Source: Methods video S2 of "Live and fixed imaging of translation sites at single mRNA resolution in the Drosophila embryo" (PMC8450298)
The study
A protocol paper for imaging translation of single mRNAs in fixed and living Drosophila embryos. A SunTag peptide array is put at the start of the hunchback (hb) coding sequence; a single-chain antibody fused to mNeonGreen (scFv-mNG) binds the peptides as ribosomes make them.

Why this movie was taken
It is the example of high-magnification live imaging. Mothers carry single copies of scFv-mNG and tdMCP-mRuby3-CAAX; fathers carry SunTag-hb with 128 MS2 loops in the 3′UTR. MCP binds the loops and CAAX anchors the mRNA to the plasma membrane. Magenta: tdMCP-mRuby3-CAAX, both unbound at membranes and bound to mRNAs. Green: scFv-mNG, marking translation sites; released tagged protein and free scFv can also give signal. Left panel merged; middle and right are single channels in grey, apparently mRuby3 and mNG (panels are unlabelled). One focal plane, Airyscan, 1.98 s per frame, 20 frames, no printed clock. Scale bar 5 µm. The exact embryo stage is not stated.

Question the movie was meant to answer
Can individual mRNAs and translation sites be followed over time, and how do their position and brightness behave?

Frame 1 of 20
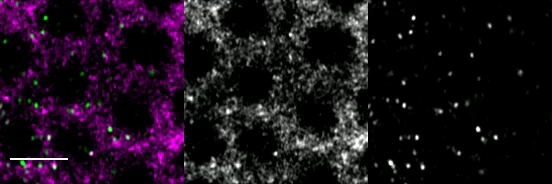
Zygotic *hunchback* (hb) mRNAs are being read by ribosomes in the crowded outer cytoplasm of the early embryo. Hb is a transcription factor that patterns the anterior. The paternal reporter is transcribed in nuclei and exported, and as each ribosome starts the coding sequence it makes the SunTag peptides first, which maternal scFv-mNG binds. Several ribosomes on one mRNA therefore concentrate mNG into a spot, while tdMCP on the 3′ loops marks the RNA itself and CAAX tethers it to membrane. The movie tests whether that tether holds single mRNAs still enough to follow translation over about 38 seconds.

At the start, dozens of mNG puncta of unequal brightness stand out over little haze, consistent with differing ribosome loads, though focus also matters. A few coincide with compact mRuby3 spots, the best candidates for translating mRNAs. Most lack a clear partner: the RNA may be lost in the unbound membrane reporter, or the spot may be released protein. The mRuby3 meshwork surrounds dark areas 3–4 µm wide, probably nuclei that exclude membrane. Puncta are sparse on one side of the field, perhaps from patterned hb expression or translation, or a tilted focal plane; one frame cannot decide.

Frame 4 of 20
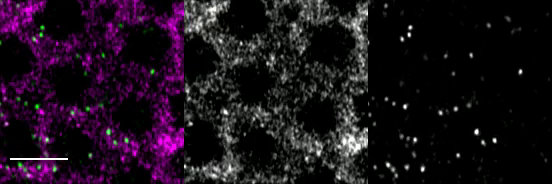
The brighter hb translation sites stay intact and almost in place over these 6 seconds. Most shift by only about 0.2 µm, and they do so in the same direction, so part of even this small movement is a slow shift of the whole field. What remains is small, as expected for large ribosome-loaded mRNAs held by the membrane tether or by crowded cytoplasm; without an untethered control, the two cannot be separated. The hold is not uniform: one site moves steadily about 0.9 µm toward a nearly stationary neighbour, far more than the shared shift. Local flow or a moving membrane could carry it, and four positions cannot establish motor transport.

Brightness varies more. One site beside a nucleus strengthens clearly, while another dims within 2 seconds, returns, and is nearly gone again. Changes this fast probably reflect movement through the focal plane more than altered ribosome load.

One compact mRuby3 spot fades while its mNG partner persists. Bleaching or noise in the RNA label could explain this, so a missing mRuby3 partner does not prove that a site lacks mRNA. The surrounding mRuby3 texture changes strongly from frame to frame, making weak RNAs hard to follow.

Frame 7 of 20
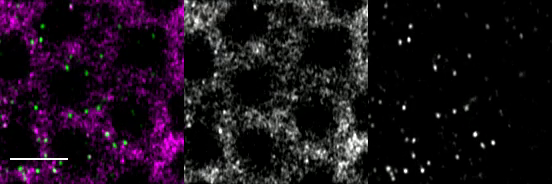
The brighter hb translation sites hold their ribosomes and their places for another 6 seconds. The cluster beneath one nucleus shifts by only about 0.2 µm, so these mRNAs can be followed individually.

Elsewhere, the brilliant site beside a nucleus fades over successive frames to a faint spot, with almost no sideways movement. Ribosome run-off should take minutes on a message this long at elongation rates measured elsewhere, so the RNA has more probably slipped out of the focal plane. Likewise, a bright site appears at another nuclear edge within one 2-second interval, too fast for a ribosome train to load; it probably entered the plane or came from a nearby spot about 1 µm away.

Two close sites near an upper nucleus separate from roughly 0.6 to 1.2 µm, so they are separate particles, and the tether leaves local mobility. At that nucleus's margin, a compact mRuby3 spot now coincides with weak mNG, possibly a lightly translated mRNA, but one frame cannot exclude chance overlap.

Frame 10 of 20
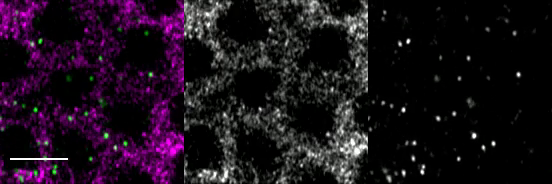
The mRNA candidate at the upper nucleus's margin gains support: its compact mRuby3 spot and weak mNG stay together through two more frames, then mRuby3 is lost and mNG nearly so in this one. Chance overlap is now less likely, and shared loss fits one lightly translated mRNA leaving the plane better than ribosome run-off, which should spare the RNA signal.

Other hb translation sites show similar exchange. The bright site followed since the start at the edge of an upper-left nucleus turns dim and broad, then disappears within 4 seconds. Conversely, the site beside the upper-right nucleus that had faded to a faint, wider spot is bright again within 2 seconds, only about 0.3 µm from where it dimmed. Reloading ribosomes that quickly is implausible, so the same particle probably dipped out of focus and returned while holding its sideways position; its mRuby3 overlap comes and goes. At the central nucleus, a bright site is replaced by a faint, broad glow over the nuclear shadow, probably an out-of-focus site above or below.

Sideways mobility remains uneven: one site slips about 0.6 µm near the central nucleus, and two lower sites close from roughly 0.9 to 0.5 µm, while the trio near the lower-right nucleus barely moves.

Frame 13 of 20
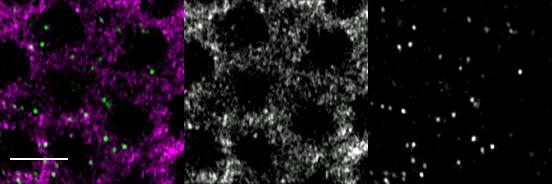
Individual hb translation sites stay anchored over these 6 seconds, and some now hold position long enough to test their identity. The trio near the lower-right nucleus keeps its arrangement while shifting together by about 0.3 µm. Other followed sites shift about 0.2 µm in the same direction, so most of this is movement of the whole field, and each mRNA's own sideways wander is only about 0.1 µm.

At the upper nucleus's margin, compact mRuby3 and mNG reappear together within 2 seconds, about 0.5 µm from where the earlier candidate was lost, and stay together through all three frames. Either the same mRNA came back into the plane or a second one entered; in both cases two labels arriving and staying together make this a strong candidate for a translating mRNA. Of the pair between the two upper-left nuclei, one member overlaps mRuby3 repeatedly, making it a candidate too; its equally bright neighbour does not. The two lower sites that had approached each other separate again to about 0.8 µm, so their approach was a fluctuation.

Depth still governs many changes. The bright site lost earlier from an upper-left nucleus's edge is back within 2 seconds at almost the same place, too fast for ribosome loading. Above the lower-right nucleus, a broad glow weakens and a sharp site appears nearby.

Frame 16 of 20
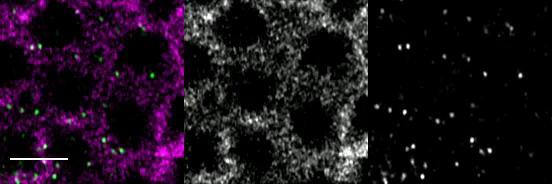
One hb translation site apparently breaks from the general anchoring. From the gap between the central and lower-right nuclei, it travels about 2.5 µm toward the upper-right nucleus, in steps of roughly 0.7–0.9 µm per frame and a nearly constant direction. That is about 0.4 µm/s, sustained over three steps while nearby sites move about 0.2 µm in all, so local diffusion or whole-field drift fits poorly. Purified dynein carries mRNA at about 0.4 µm/s [PMC6056235], and oskar mRNA in fly oocytes moves at about 0.5 µm/s [PMC5125753], so motor transport is plausible, but local flow is not excluded. The last step is the least certain link: it ends about 0.3 µm from where a dimmer, nearly stationary site had been, although the brightness matches the runner better. It shows no clear mRuby3 partner, so it may be an untethered translating mRNA or released protein.

Most others hold. The trio stays together, and the upper-left pair narrows from about 1.0 to 0.7 µm, with the same member still overlapping mRuby3. The site that had returned at the upper-left nucleus's edge is replaced within 2 seconds by a dim, broad spot about 0.7 µm away, as if leaving focus again. Fast sideways runs, as well as focal changes, could therefore explain some earlier sudden appearances.

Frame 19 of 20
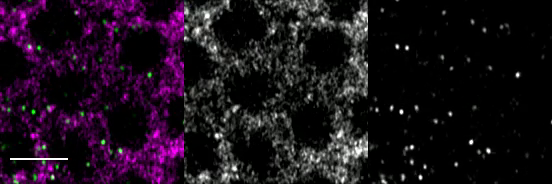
The directed run does not continue. If the site near the upper-right nucleus is the same particle, it steps back about 0.6 µm, jumps about 1.1 µm toward the nuclear margin, then nearly stops while dimming. Reversals and pauses are known for motor-driven mRNAs elsewhere, but they also suit irregular flow or mistaken linking between frames, so motor transport is less secure than the straight run suggested.

The other bright hb translation sites remain anchored: the two outer members of the lower-right trio keep their spacing as the middle one dims by about a third, and the upper-left pair spreads to about 0.9 µm, one member still overlapping mRuby3. The brightest site beside the upper-right nucleus moves only about 0.3 µm and shows no mRuby3 beyond the surrounding texture, so its RNA identity stays open. At the upper nucleus's margin, by contrast, mNG and compact mRuby3 remain together in every frame, as expected if one anchored mRNA carries both the RNA label and its growing peptides.

Below the central nucleus, mNG and compact mRuby3 appear together within 2 seconds, more consistent with a translating mRNA entering the plane than with translation starting.

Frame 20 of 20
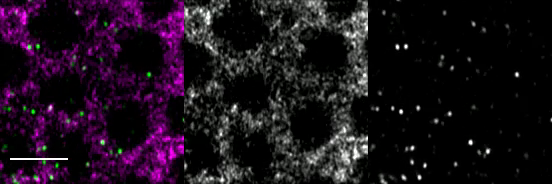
The hb translation sites end the 38 seconds arranged much as they began: bright ones stay within about 0.2 µm over this interval, and the upper-left pair narrows again to about 0.7 µm, a fluctuation around stable positions. Since the start the followed sites have moved about 1 µm together, but that shared movement has now stopped. The possible runner near the upper-right nucleus has dropped almost to background, so its transport stays unresolved.

Below the central nucleus, mNG and compact mRuby3 remain together and overlap more closely, strengthening the case for a translating mRNA. The pair of signals at the upper nucleus's margin is the strongest case, having stayed together in ten successive frames. The bright outer members of the trio and the brightest site by the upper-right nucleus show no overlap clearly above the surrounding mRuby3 texture, so their RNA identity is unproven. Between the two right-hand nuclei, a compact mRuby3 spot without mNG vanishes within 2 seconds; it could be an untranslated mRNA leaving focus or unbound membrane reporter.

Bright sites can therefore be followed here, but RNA identity is harder to confirm, and a single plane cannot turn brightness into ribosome load.

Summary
*hb* mRNAs made in the nuclei are translated in the surrounding cytoplasm. Each ribosome makes the SunTag peptides first, so several ribosomes on one mRNA gather enough maternal scFv-mNG to form a spot, while tdMCP-mRuby3-CAAX marks the RNA and ties it to membrane.

At 0 s, dozens of unequal mNG sites lay around the probable nuclei. Most of the brighter ones kept their places relative to each other throughout, while weak sites, and some bright ones, came and went within 2–6 s. Two bright sites vanished or faded and returned to almost the same place. These changes are faster than expected ribosome loading or run-off and fit movement through the plane. Between about 24 and 30 s, one site apparently ran 2.5 µm; by 36 s it had slowed and dimmed, and by 38 s it was almost at background.

The followed sites also moved about 1 µm together, mostly in the first 30 s, and the nuclei moved 0.6–1.1 µm. Being anchored here means holding place relative to local structures while the field slowly drifts.

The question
Partly. Bright translation sites can be followed individually: the outer members of the lower-right trio and the upper-left pair are recognisable in every frame. After the shared drift is removed, a typical followed site moves about 0.1 µm per frame and 0.3 µm over the whole movie, with one possible fast run (frames 13–16). Brightness fluctuates much more, but one plane cannot separate ribosome load from focus. Each channel's average brightness is also practically the same in every frame, which suggests rescaling, so slow bleaching or slow loss of translation could be hidden.

Single mRNAs are followed less securely. About 15% of the brighter mNG detections coincide with strong local mRuby3, against 4% at positions shifted aside, so some overlap is real, but unbound membrane reporter hides most candidates. The best case is at the upper nucleus's margin, where compact mRuby3 and mNG stay together in frames 7–9 and again in frames 11–20; another lies below the central nucleus in frames 19–20. Translation switching on or off is not demonstrated, and the tether's effect cannot be judged without an untethered control.

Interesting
1. One site apparently moved at about 0.4 µm/s among nearly still neighbours (frames 13–16), a speed dynein reaches with mRNA in vitro [PMC6056235]. It could be motor-driven mRNA that escaped the tether, or flow, released protein or mistaken linking, as the last step ends close to a dimmer site. Confidence is low. Faster volumetric imaging with colcemid or dynein inhibition would test it.

2. Translation sites and nuclei shift in much the same direction, by about 1.2–1.4 µm at the trio but only about 0.4 µm beside the upper-right nucleus (frames 1–20). The unevenness suggests slow cytoplasmic flow or deformation of the cortex more than simple stage drift. Confidence is high for the shared movement, low for its cause. Tracking nuclei and a membrane landmark, then subtracting their motion, would show each mRNA's own mobility.

3. Translation sites stay sparse toward the right side, from about 17 per frame in the densest quarter of the field to 2–3 in the sparsest, even though mRuby3 is brightest there (frames 1–20). This could reflect fewer *hb* mRNAs, less translation or a tilted plane. The paper's low-magnification movie shows SunTag-*hb* sites thinning out over several nuclei at the edge of their domain, so a domain border is plausible. The pattern is secure, its cause is not. Z-stacks with single-molecule FISH for SunTag-*hb*, at known anterior–posterior position, would separate these.

